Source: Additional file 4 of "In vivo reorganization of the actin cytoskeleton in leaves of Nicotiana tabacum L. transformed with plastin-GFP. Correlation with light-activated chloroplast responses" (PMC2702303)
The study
The authors use confocal microscopy to image actin in living leaf mesophyll cells of transgenic tobacco (Nicotiana tabacum cv. Samsun) under different light conditions and drug or ion treatments. Separately, they measure chloroplast movements as changes in light transmission through leaf pieces.

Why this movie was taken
It is one of three short time series of mesophyll cells that the text links to irradiation with strong light. The caption of this one does not give the light colour; a companion movie used strong blue light. No drug or ion treatment is mentioned. Green is plastin-GFP, a truncated human plastin fused to GFP that labels filamentous actin; orange-red is chloroplast autofluorescence. Single view, 3 frames, 512 by 512 pixels, one frame every 2 min, so about 4 min in all. The time since the light was switched on is not given. No scale bar or clock is printed, and it is not stated whether frames are single sections or projections.

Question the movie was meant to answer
How do the actin strands in living mesophyll cells behave over a few minutes under strong light?

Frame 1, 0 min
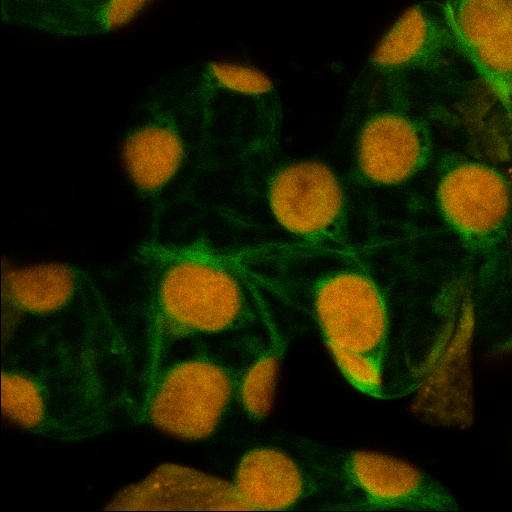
These are lobed leaf mesophyll cells, with air spaces between the lobes. In such cells a large vacuole normally presses the cytoplasm into a thin layer against the wall, and actin filaments and bundles in that layer carry myosin-driven streaming and help move and anchor chloroplasts. In Arabidopsis, strong blue light acts mainly through phot2 to send chloroplasts to the walls parallel to the light, using short actin filaments at the chloroplast surface, probably without myosin (PMC4911103). The movie asks whether the strands themselves reorganise over minutes under strong light.

At this moment the cells keep an extended actin network. Plastin-GFP marks long bundles that fan out from a bright junction beside the central-left chloroplast: one runs down that chloroplast's flank, others pass close to its neighbours, and a thin strand continues to the far-right chloroplast. A finer, hazier mesh lies between them. Label is also concentrated around many chloroplasts, which fits actin associated with their surface, although unbound plastin-GFP in the thicker cytoplasm there could add to it. Small dark holes in that cytoplasm are probably other organelles that exclude the probe. About half of the chloroplasts lie face-on as broad discs, while several others sit edge-on along the cell margins. With the time since light onset unknown, one frame cannot show whether an avoidance response is starting, under way or complete.

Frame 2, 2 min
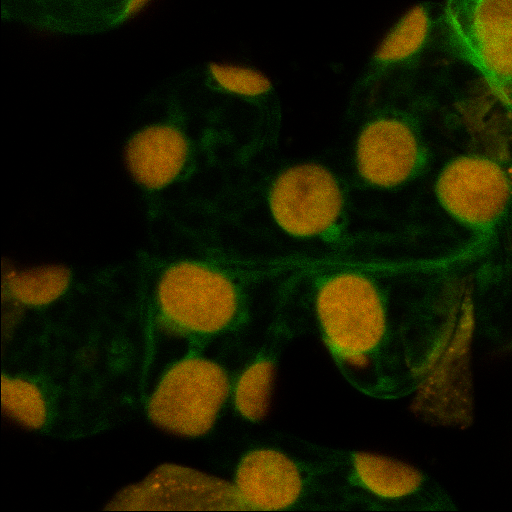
The mesophyll cells rebuild their actin bundles within two minutes while most chloroplasts barely move. The bright junction beside the central-left chloroplast has dispersed and most of its fan is gone, but the bundle along that chloroplast's flank remains, dimmer and slightly displaced. The arc and thin strand that led toward the far-right chloroplast are replaced by one stronger, straighter bundle, which crosses the cell lower down and curves up to the cytoplasm beneath it. Existing strands probably slid and zipped together, with some severing and regrowth and myosin pulling; plant actin bundles are known to do all of these (PMC3426786), but two-minute sampling cannot separate them.

Most chloroplasts shift by less than a fifth of their diameter, so this remodelling does not need large chloroplast displacement, and they show no collective move to the side walls. The small chloroplast tucked beneath the elongated one has mostly left view, along with the thick labelled cytoplasm around it, by moving or through a slight focus change. Label between chloroplasts falls by about a fifth, much like the chloroplast and debris autofluorescence, so general dimming alone does not show actin loss. Against this trend the junction loses about half its label and the bundle in the upper-right cell brightens, so those two changes are more likely local redistribution.

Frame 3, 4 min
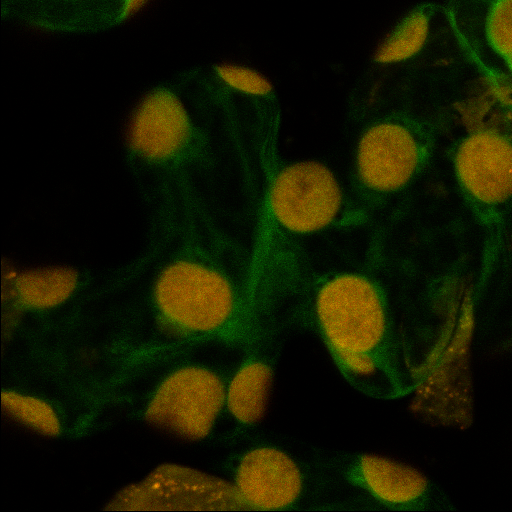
The mesophyll cells rebuild their actin again, this time along a different axis. The bundle that crossed the cell and the one on the central-left chloroplast's flank have gone, and plastin-GFP now marks bundles running from the upper lobe past the central chloroplast to a broad junction beside the central-left one, with others spreading from there into the left lobe. Bundle sliding, zippering and turnover, with myosin pulling, probably all contribute. Label rises in the upper lobe and around the new junction but falls in the right part, the lower cell and the upper-right bundle, so bundles are lost in some places and gained in others rather than failing everywhere; a small focus shift and some bleaching could add to both.

Central chloroplasts hardly move, but the upper-left one shifts by about half a diameter toward its lobe tip and the far-right one by about 0.4. The lower-left one slides along the margin and becomes narrower, perhaps tilting edge-on. In the upper-right cell a large chloroplast draws away from the margin, opening a gap beside the now thinner bundle. Label below the far-right chloroplast now trails down the cell margin, so strand and chloroplast may have moved together. More of the small chloroplast under the elongated one is visible again, so it probably stayed nearby, partly out of focus at 2 min. Overall, the network stays dynamic without a collective chloroplast retreat to the side walls.

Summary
Mesophyll cells hold their chloroplasts in a thin layer of cytoplasm, where actin bundles carry myosin-driven streaming and help move and anchor organelles. In this movie the bundles were rearranged repeatedly while most chloroplasts stayed near their positions. At 0 min, plastin-GFP marked bundles fanning from a junction above the central-left chloroplast, with a thin strand already reaching the far-right one. By 2 min most of that fan had gone, though the bundle on the central-left chloroplast's flank remained, and one stronger, straighter bundle crossed the cell to the cytoplasm beneath the far-right chloroplast. By 4 min both had gone; others ran from the upper lobe past the central chloroplast to a broad junction on the other side of the central-left one. Label around many chloroplasts persisted, though its strength varied. Between 2 and 4 min the upper-left chloroplast moved by about half a diameter and the far-right one by about 0.4, the lower-left one came to look narrower along the cell margin, and one in the upper-right cell drew away from its margin. Sliding, bundling, severing and regrowth probably all contributed, but the sampling cannot separate them.

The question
The movie answers the question partly. Under strong light, the actin strands remain present but are not fixed: the main bundles change position, direction and junctions between 0 and 2 min, and more thoroughly between 2 and 4 min. Label dims overall, much of it together with autofluorescence between 0 and 2 min, yet new prominent bundles appear at both later times, so the network is being rebuilt rather than simply breaking down; a partial loss of actin cannot be excluded. Chloroplasts make individual shifts but no collective move to the side walls. In the companion movie of a cell beside the vascular bundle under strong blue light, strands are also replaced within 2 min while chloroplasts stay nearly still, so this behaviour is not peculiar to these cells. The movie cannot show that light causes the remodelling, since it has no dark or weak-light control and no known light-onset time. Small focus changes may also exchange some strands, and three frames cannot give rates.

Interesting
First, bundles converge beside the central-left chloroplast at 0 and 4 min, on different sides, although the network changes between. This may be a recurring actin-organising site, or a nucleus may lie nearby: at 4 min smooth, hazy label fills the area beside the new junction, and in another companion movie the nucleus is a smooth, moderately labelled disc that bundles surround and that moves across its cell. No nuclear outline is clear here, so confidence is low; rapid z-stacks with a nuclear marker would test it.

Second, neighbouring chloroplasts differ in mobility: central ones stay within a tenth of a diameter per interval while the upper-left and far-right ones shift several times farther, and the strand at the far-right one changes course. Local anchoring may differ, or strands may pull some chloroplasts. In Arabidopsis, chloroplasts are moved by short filaments at their own surface, probably without myosin (PMC4911103), which could explain why bundles turn over beside chloroplasts that stay put. The difference is clear, its cause uncertain; tracking at seconds-scale intervals, with myosin inhibition or local strand ablation, would help.

Third, label beside the central chloroplast changes from cytoplasm around dark holes (0 min) to a compact patch (2 min) to an elongated patch farther out (4 min), with a dark hole still next to it each time. This may be local actin assembly or streaming cytoplasm carrying unbound probe. Confidence is low; free fluorescent protein and an organelle marker imaged alongside a second actin probe such as Lifeact would distinguish them.

